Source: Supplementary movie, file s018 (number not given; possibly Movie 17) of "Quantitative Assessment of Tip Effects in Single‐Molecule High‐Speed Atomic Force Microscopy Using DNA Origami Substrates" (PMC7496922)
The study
The authors use triangular DNA origami carrying biotin to measure how the rapidly scanned AFM tip affects protein-ligand binding, varying line rate and set point ratio. No cells are filmed.

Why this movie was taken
It is one of a series at different scan settings. Triangles on mica were incubated with excess streptavidin for at least 1 h, then imaged continuously. Each triangle has a single biotin in the centre of each of its three trapezoids (one-bond binding) and a biotin pair at one corner of each trapezoid (two-bond binding). Bound streptavidin appears as a small spot on the triangle; brighter presumably means higher. One panel, 1 × 1 µm, scale bar 200 nm, free amplitude 3.3 nm. The clock runs from 8 to 605 s over 71 frames, about 8.5 s apart, implying a line rate of about 60 Hz at 512 lines. The set point ratio is not labelled (0.7, 0.8 or 0.9; file order suggests 0.9, unsure).

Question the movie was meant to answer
Does streptavidin occupancy of the single and paired biotin sites change during continuous scanning, and if so how?

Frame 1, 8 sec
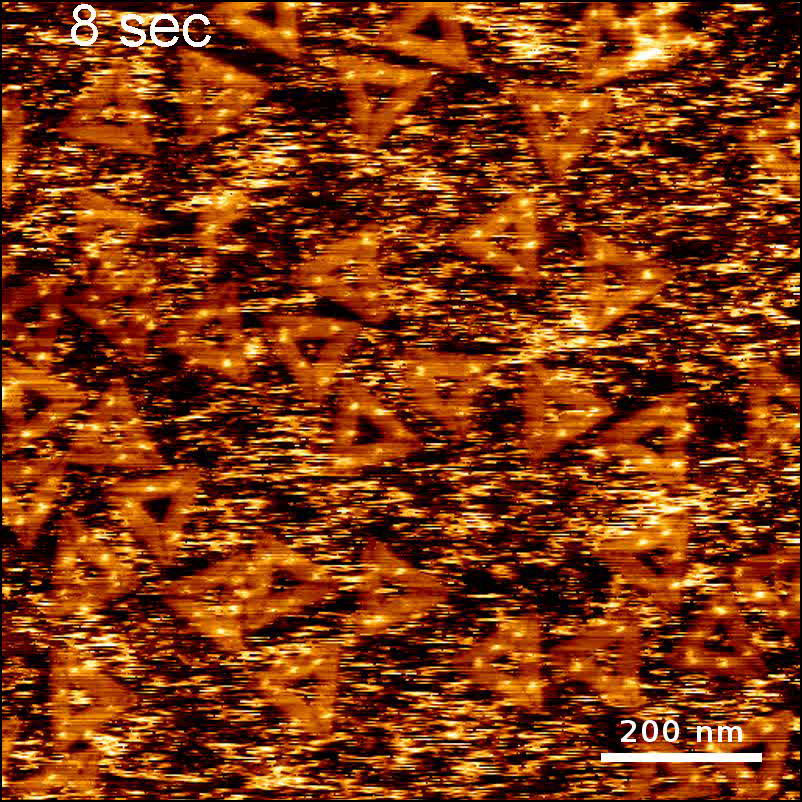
Each triangle is a folded DNA scaffold, probably held to the negatively charged mica by cation bridges, that displays biotin at six addresses: one in the middle of each trapezoid and a close pair at one corner of each. Streptavidin is a tetramer about 5 nm across with four biotin pockets, so it can hold a central site by one bond, while at a paired site it can grip both biotins and should stay attached if one bond fails. In other work, streptavidin-biotin dissociates spontaneously over hours to days, so marked loss within ten minutes would point to force from the tapping tip. Free protein can refill emptied sites, so occupancy reflects the balance of loss and rebinding.

After the incubation, and already through one scan, the triangles are intact and many carry several streptavidins, seen as compact raised spots mid-trapezoid and near corners. Other expected sites show no clear spot, but one frame cannot tell an empty site from a missing biotin or poor tracking. Between triangles, the mica is covered in short streaks along the fast scan direction, probably excess streptavidin, weakly adsorbed and moving between scan lines or pushed by the tip. This would be a nearby reservoir for rebinding, though it also makes spots at triangle edges harder to score.

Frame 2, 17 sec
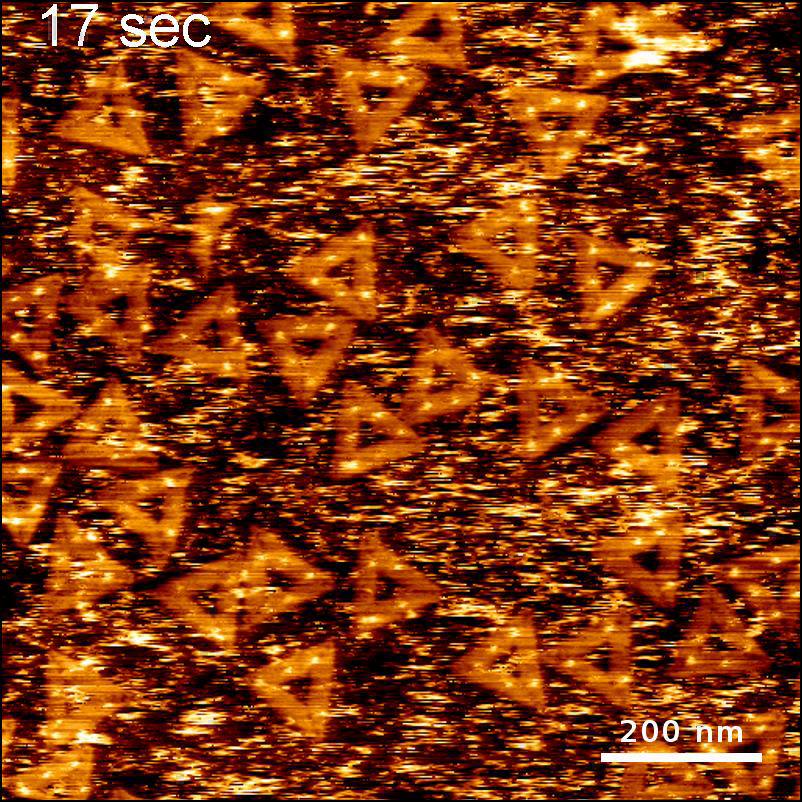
One triangle near the middle of the field has come loose from the mica and settled in a new orientation, while its close neighbours kept theirs. At 8 sec it had a flat side toward the top of the scan; now a flat side faces left and a corner points right, a turn of roughly 40° given its threefold symmetry. It is intact and still shows several spots, so its streptavidins probably rode along, although a swap with another triangle between scans cannot be excluded. Origami is probably held by many weak, exchangeable cation bridges, so a tip push or thermal motion could let it pivot without breaking biotin bonds.

Elsewhere, most triangles keep their places and their central and corner spots, with no clear net loss of streptavidin. Many outlines and central holes are sharper, probably from better tip tracking, so newly visible spots need not be new binding. The mica between triangles remains streaked, consistent with mobile protein still being available.

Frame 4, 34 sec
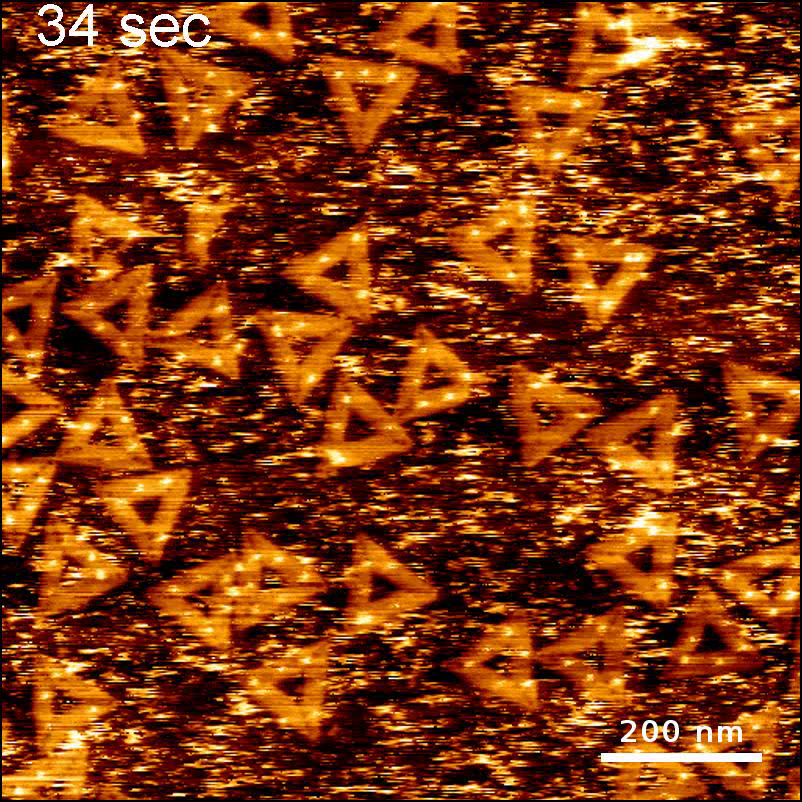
A DNA triangle above and right of the field's centre pivots on the mica by roughly 15° over two scans: its left side stood nearly upright at 17 sec, it was turned by 25 sec, and it now lies with a side tilted toward the top. The triangle stays intact and carries several streptavidins throughout, suggesting that its cation bridges to mica broke and re-formed a few at a time while its biotin bonds mostly held. The tip probably helps, though thermal motion could do the same. The triangle that turned earlier stays within about 10° of its new orientation.

Most other triangles keep recognisable central and corner streptavidins, with no clear overall loss. One possible exception is a central triangle, whose top trapezoid showed a spot near its middle at 17 sec but not in the two following scans. This may be a one-bond streptavidin lost, though poor tracking could hide it. The mica remains streaked, so protein probably remains available for rebinding.

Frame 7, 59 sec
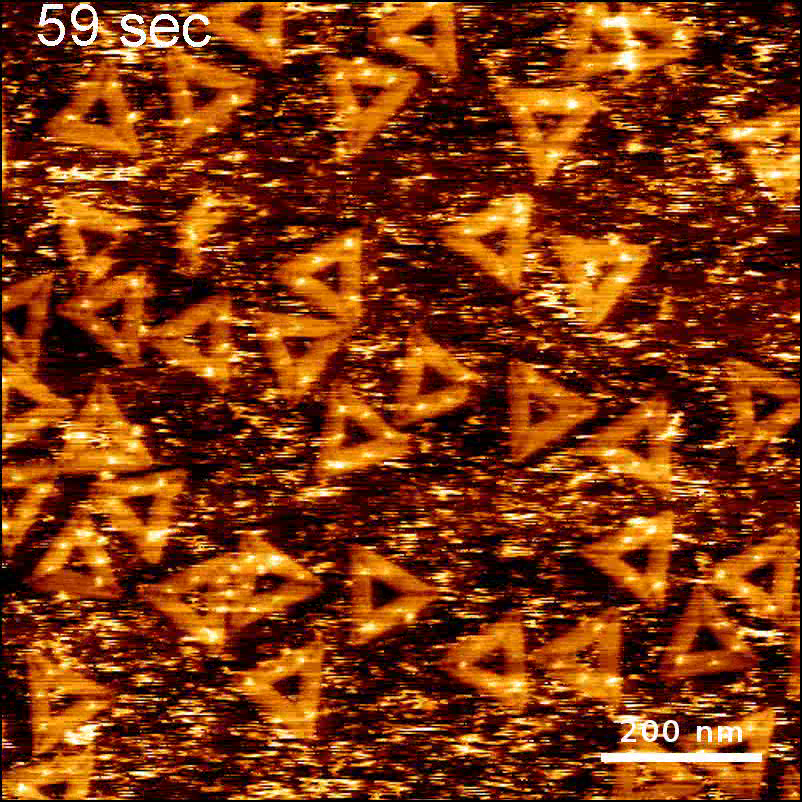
A triangle near the lower left edge of the field pivots on the mica, going from a flat side on the left at 34 sec to a corner pointing nearly up at 42 sec, a turn of roughly 15-20°. It then holds about that orientation through 59 sec and still shows several streptavidins. Its contacts with mica probably let go and re-formed within one scan, while at least most of its biotin bonds held. This is further evidence that the origami's grip on mica is weaker than streptavidin's grip on biotin.

The triangle above the central cluster shows why single scans cannot score binding. A streptavidin beside the left end of its opening is plain at 8, 17 and 25 sec, almost invisible at 34 sec, and present again in the next three scans. The protein could have left and been replaced within two scans, but one bound molecule missed by the tip is simpler. Elsewhere, individual spots flicker between scans, but occupied central and corner sites remain common and no sustained overall loss is evident.

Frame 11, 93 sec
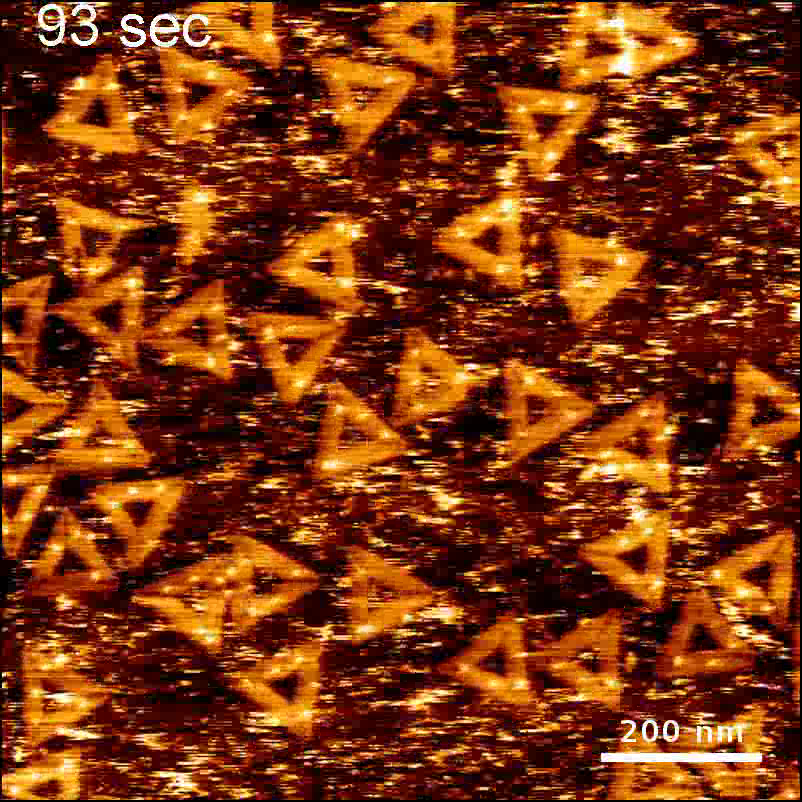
The paired-site streptavidins hold their biotins while the DNA triangles keep shifting on the mica, so the origami's surface contacts still look like the weaker link. The triangle that pivoted by 34 sec now turns roughly 10° back, and one near the right edge wavers. Both stay intact, suggesting that their cation bridges slip and re-form. A small DNA piece near the upper left changes from a slanted, branched outline to a narrow upright bar. It is probably a broken or misfolded origami with too few contacts to hold still.

Just below the centre, one triangle keeps its lower-left corner streptavidin. On the flat-topped triangle toward the upper right, the proteins at the right end of its top side and near its bottom corner stay bright while the spot in the middle of the top side fades, as expected if one biotin bond holds less securely than two. Central spots are growing fainter on several other triangles too. Loss is plausible, though movie compression also smooths faint spots. The overlapping pair's upper edge likewise shows fewer spots than at 59 sec. The mica stays streaked, so rebinding remains possible.

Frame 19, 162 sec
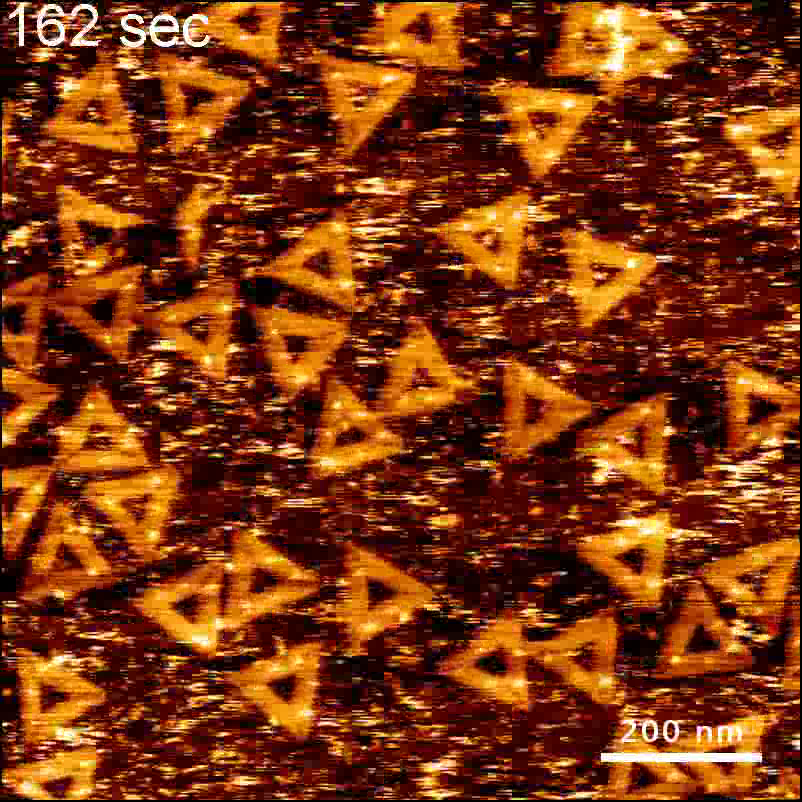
The two DNA triangles of the overlapping pair come apart. They share a crowded seam through 119 sec, then a narrow strip of mica opens between them by 127 sec and stays open to 162 sec. Each now shows a complete outline, so neither seems to have torn. They were probably held by partial overlap or weak edge contacts. A streptavidin bridging biotins on both is possible, but its bonds would be harder to break. The left triangle keeps a raised spot at its bottom corner, so whatever joined them probably failed before that corner's protein let go.

The triangle at the centre of the field swings back and forth by about 15-20° without settling, and the repeatedly pivoting one to its upper right rotates and returns. The small DNA piece bends into a hook, as expected of a flexible, poorly folded fragment.

The two kinds of site now differ. Averaged over several scans, clear spots fall from about 40% of central sites at 42-76 sec to about 20% by 85-127 sec, while paired corner sites fall only from about 50% to 43%. Easier escape from a single biotin would explain this, though smoothing by movie compression may hide some faint central proteins.

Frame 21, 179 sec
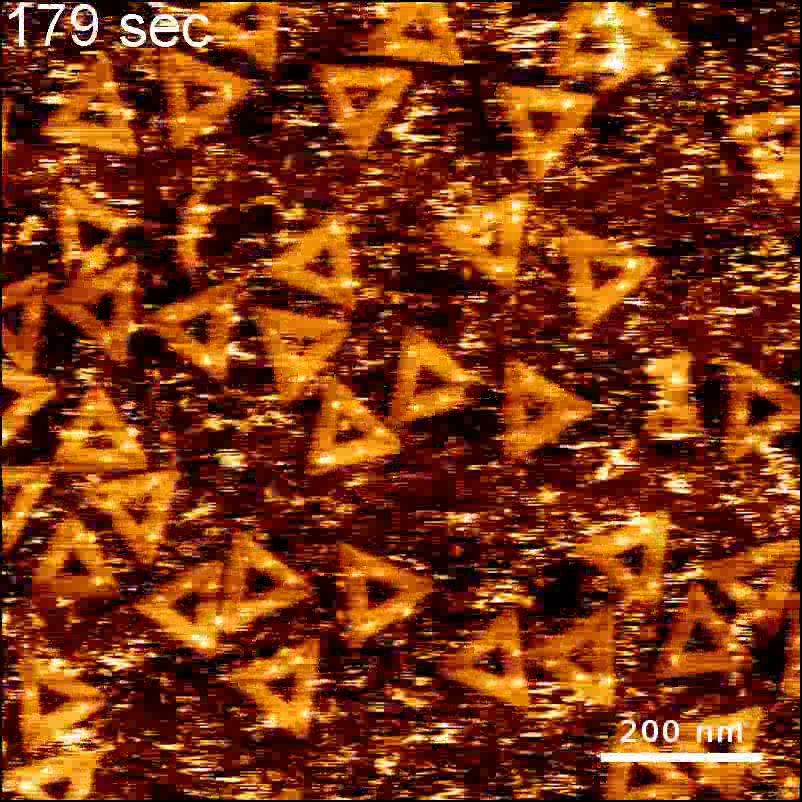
One DNA triangle, right of centre and near the right edge, loses its shape, the first clear failure of an origami itself. Its three sides and hole are visible at 162 sec, but one scan later it is irregular and broken up, and by 179 sec a compact, waisted bar with raised spots lies slightly above its old place. Its trapezoids probably folded over one another at their flexible corner joins after its mica contacts failed. A tear that left only part of it is also possible, and tip force is the likely trigger. Its biotin sites can no longer be scored, so their disappearance should not be counted as streptavidin unbinding.

The central triangle swings partway back, by about 15-20°, toward a flat left side, so it seems to wobble on its cation bridges rather than settle. Its upper-right neighbour keeps its orientation and the streptavidin near its right corner. Most other triangles remain intact and decorated, with no clear overall loss.

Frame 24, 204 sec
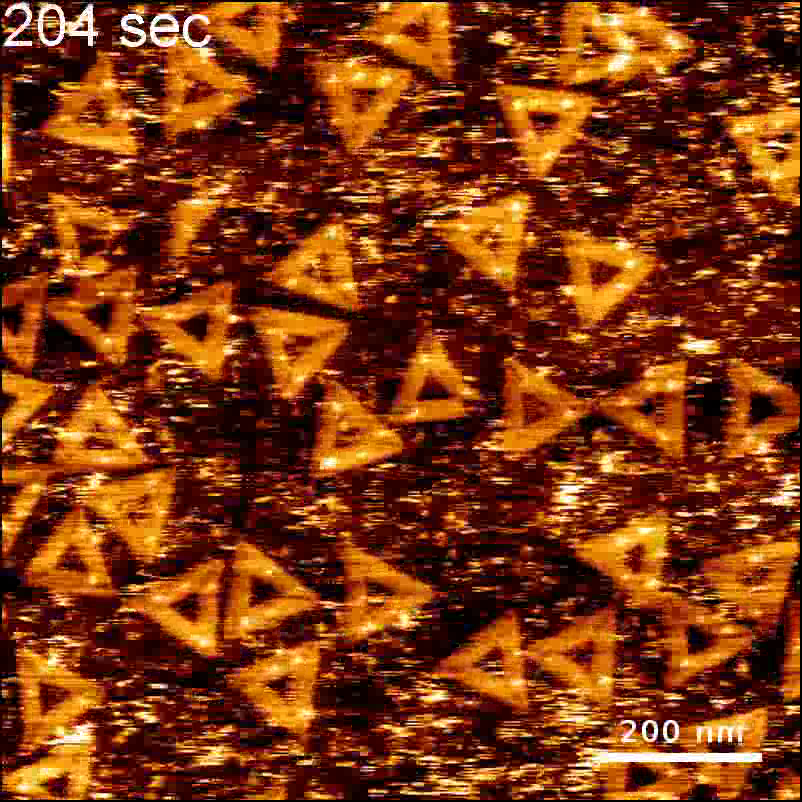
The DNA triangle near the right edge that seemed to have failed is whole again. The compact bar of 179 sec is replaced one scan later by three complete sides around an open hole, with a corner almost touching its left neighbour, and it stays so through 204 sec. This corrects my account of a lasting failure: the origami probably folded at its flexible corners and reopened, or turned over, which would press its streptavidins against the mica. Replacement by another triangle is also possible, so its streptavidins cannot be compared across the gap. A tall, compact mass that had sat against its lower side stays behind on the mica, so that was surface material and not protein bound to this origami.

The central triangle lets go of its mica contacts again and turns roughly 20° to rest with a corner nearly up. A triangle at the lower right also turns roughly 20° to a flat left side between 179 and 196 sec, ending against the triangle above it. The small DNA piece straightens from a hook to a narrow wedge. Many triangles keep corner streptavidins and some central ones, with no clear further loss, so mica attachment still looks weaker than biotin binding.

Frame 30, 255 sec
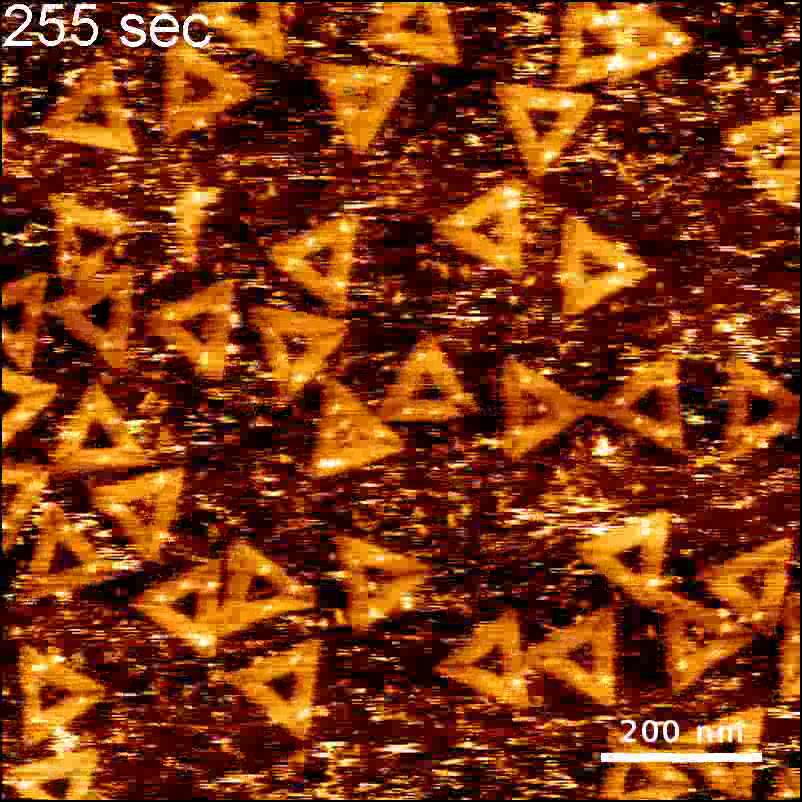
The DNA triangles keep slipping on the mica while paired-site streptavidins mostly stay put. The often-pivoting triangle to the upper right of the central one holds still through 238 sec, then turns roughly 15° by 255 sec to a flat left side; spots remain near its right corner, so at least that site probably stays occupied. Another, to the upper left of the central triangle, swings by roughly 15-20° from 230 sec. The central triangle now stays corner-up, so its cation bridges may have found a steadier arrangement.

The pair that separated by 127 sec comes back into contact: the mica strip between them largely closes at 247 sec and remains closed along their lower edges at 255 sec. Their separation was therefore reversible, consistent with weak edge contact or partial overlap.

Below the centre, the lower-left corner streptavidin persists, but that triangle's opening, clear mica at first, has risen most of the way to the height of the DNA. Protein or loose DNA may have lodged there, or the trapezoids may have crept inward; neighbours keep open holes in the same scans, so a blunt tip is unlikely. A few compact dots now hold their places on the mica between scans. Central spots still flicker, with no further net loss since about two minutes.

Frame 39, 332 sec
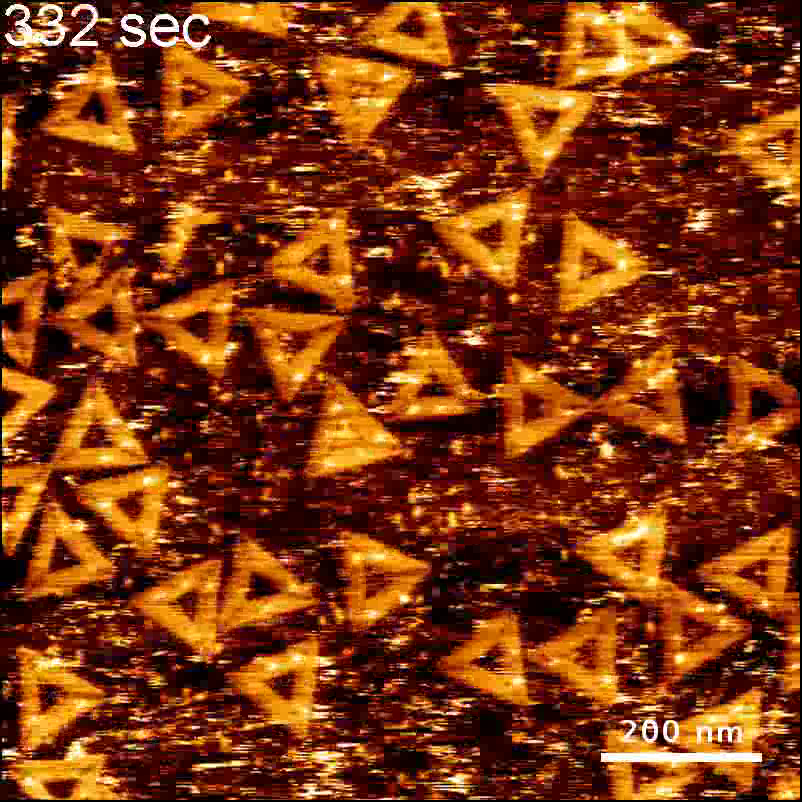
The DNA triangles now rock on the mica rather than simply drifting. The one upper left of the central triangle tips by roughly 15-20° at 264 sec, returns at 281 sec, tips again from 298 to 315 sec and is back at 332 sec. Returning to the same poses suggests that it keeps some cation bridges as pivots while others break and re-form, under tip force or thermal motion. By 332 sec a lower-left triangle has turned and shifted about 10 nm leftward, toward its neighbours.

Streptavidin does not thin further. The flat-topped triangle left of the centre looks smooth in some scans from 298 sec, but spots return at 307 sec, and averaged over several scans clear spots remain at about 40% of paired and a quarter of central sites, as at about 240-280 sec. The mica is changing more: roughly 50 compact dots now hold the same positions from scan to scan, against about 30 at 255 sec, while the streaks fade. Some of the mobile protein is probably sticking to mica, which would shrink the supply for rebinding. The opening of the triangle below the centre is now as high as its sides.

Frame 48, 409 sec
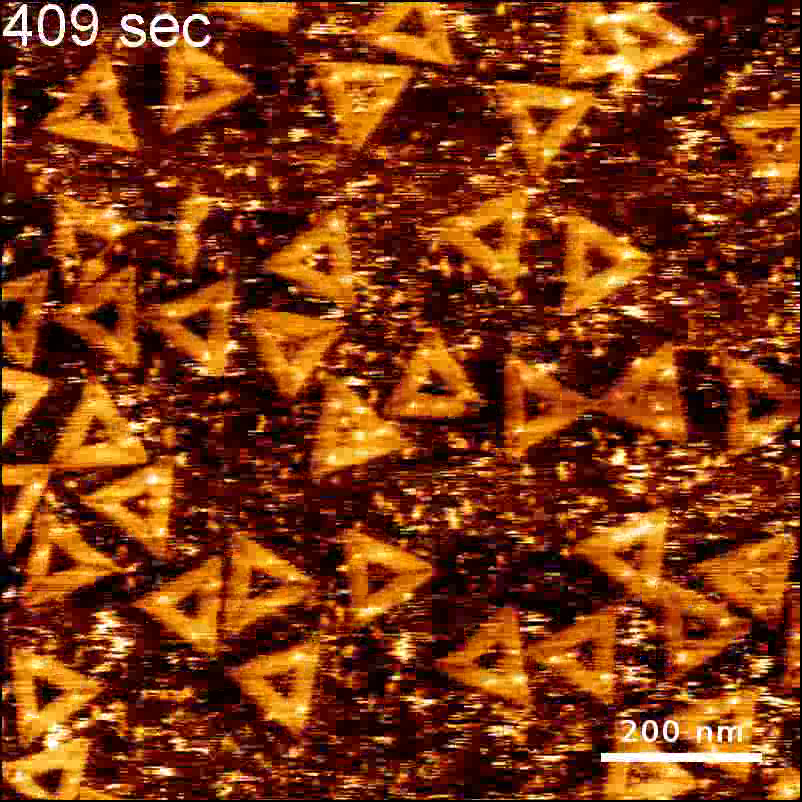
The neighbouring DNA triangles below and left of the centre keep touching and parting, so whatever joins them is weak. The pair that met again by 255 sec presses together along its lower edges around 358 and 383 sec. By 400 sec a strip of mica separates them again, and by 409 sec the right triangle has turned slightly so that their facing sides run nearly parallel. Repeated opening makes a streptavidin bridge less likely, since that bond should persist; loose edge contact or slight overlap fits better.

The rocking triangle upper left of the centre leans against the one below from 349 to 366 sec, then swings clear by 383 sec, again suggesting cation bridges that break and re-form.

Bound streptavidin stays roughly level: many triangles still show spots at 409 sec, the triangle below the centre keeps its lower-left corner protein, and the flat-topped one toward the upper right keeps the spot at the right end of its top side. The fixed dots on the mica continue to increase, to about 60. They may be streptavidin adsorbing from solution, or protein released from origami. Mobile streaks remain, so rebinding could still mask individual losses.

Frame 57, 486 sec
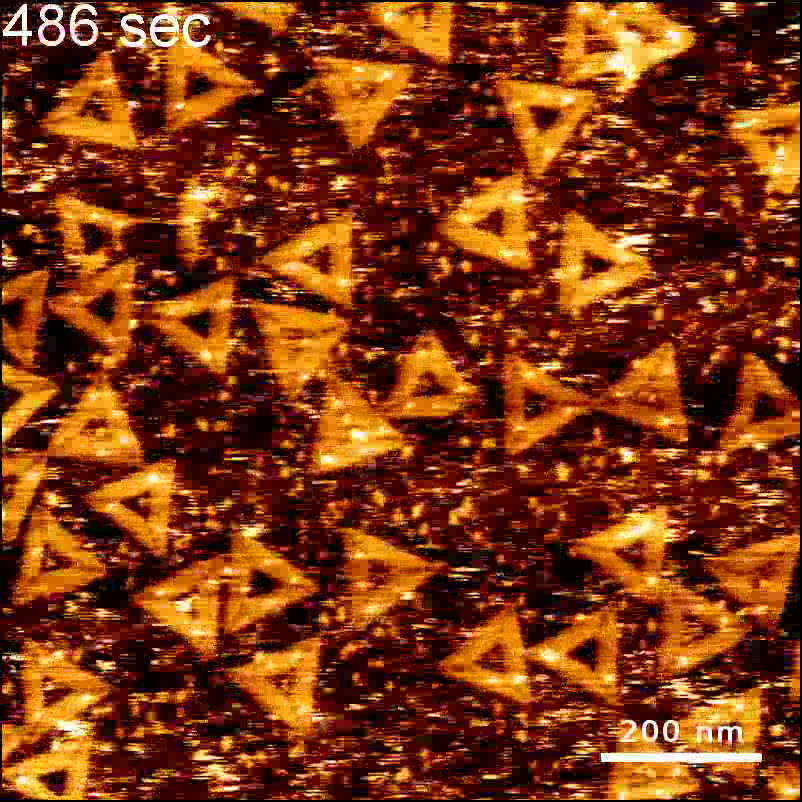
The DNA triangles keep rocking about weak mica contacts without any clear wave of streptavidin loss. The one at the upper right of the central group leans one way from 417 to 452 sec, straightens by 460 sec, then leans the opposite way by 486 sec, ending about 15 nm higher. All three sides and its hole survive, so its cation bridges probably exchanged a few at a time. A triangle at the right edge also turns, by roughly 20°.

The lower-left pair opens and closes every few scans: it is pressed together around 435 and 478 sec, and at 486 sec mica shows along the lower half of the seam while a raised spot spans its upper end. Loose edge contact explains the opening, and a protein may now sit across the upper end. By contrast, the two corner-to-corner triangles right of the centre stay joined throughout; end stacking or a streptavidin bridge could hold them, though chance proximity is possible.

The triangle just left of the centre loses its open hole, as the one below the centre did earlier, and fixed dots on the mica reach about 80. Several triangles still carry spots. The long-lived corner streptavidin below the centre remains visible as a bright patch.

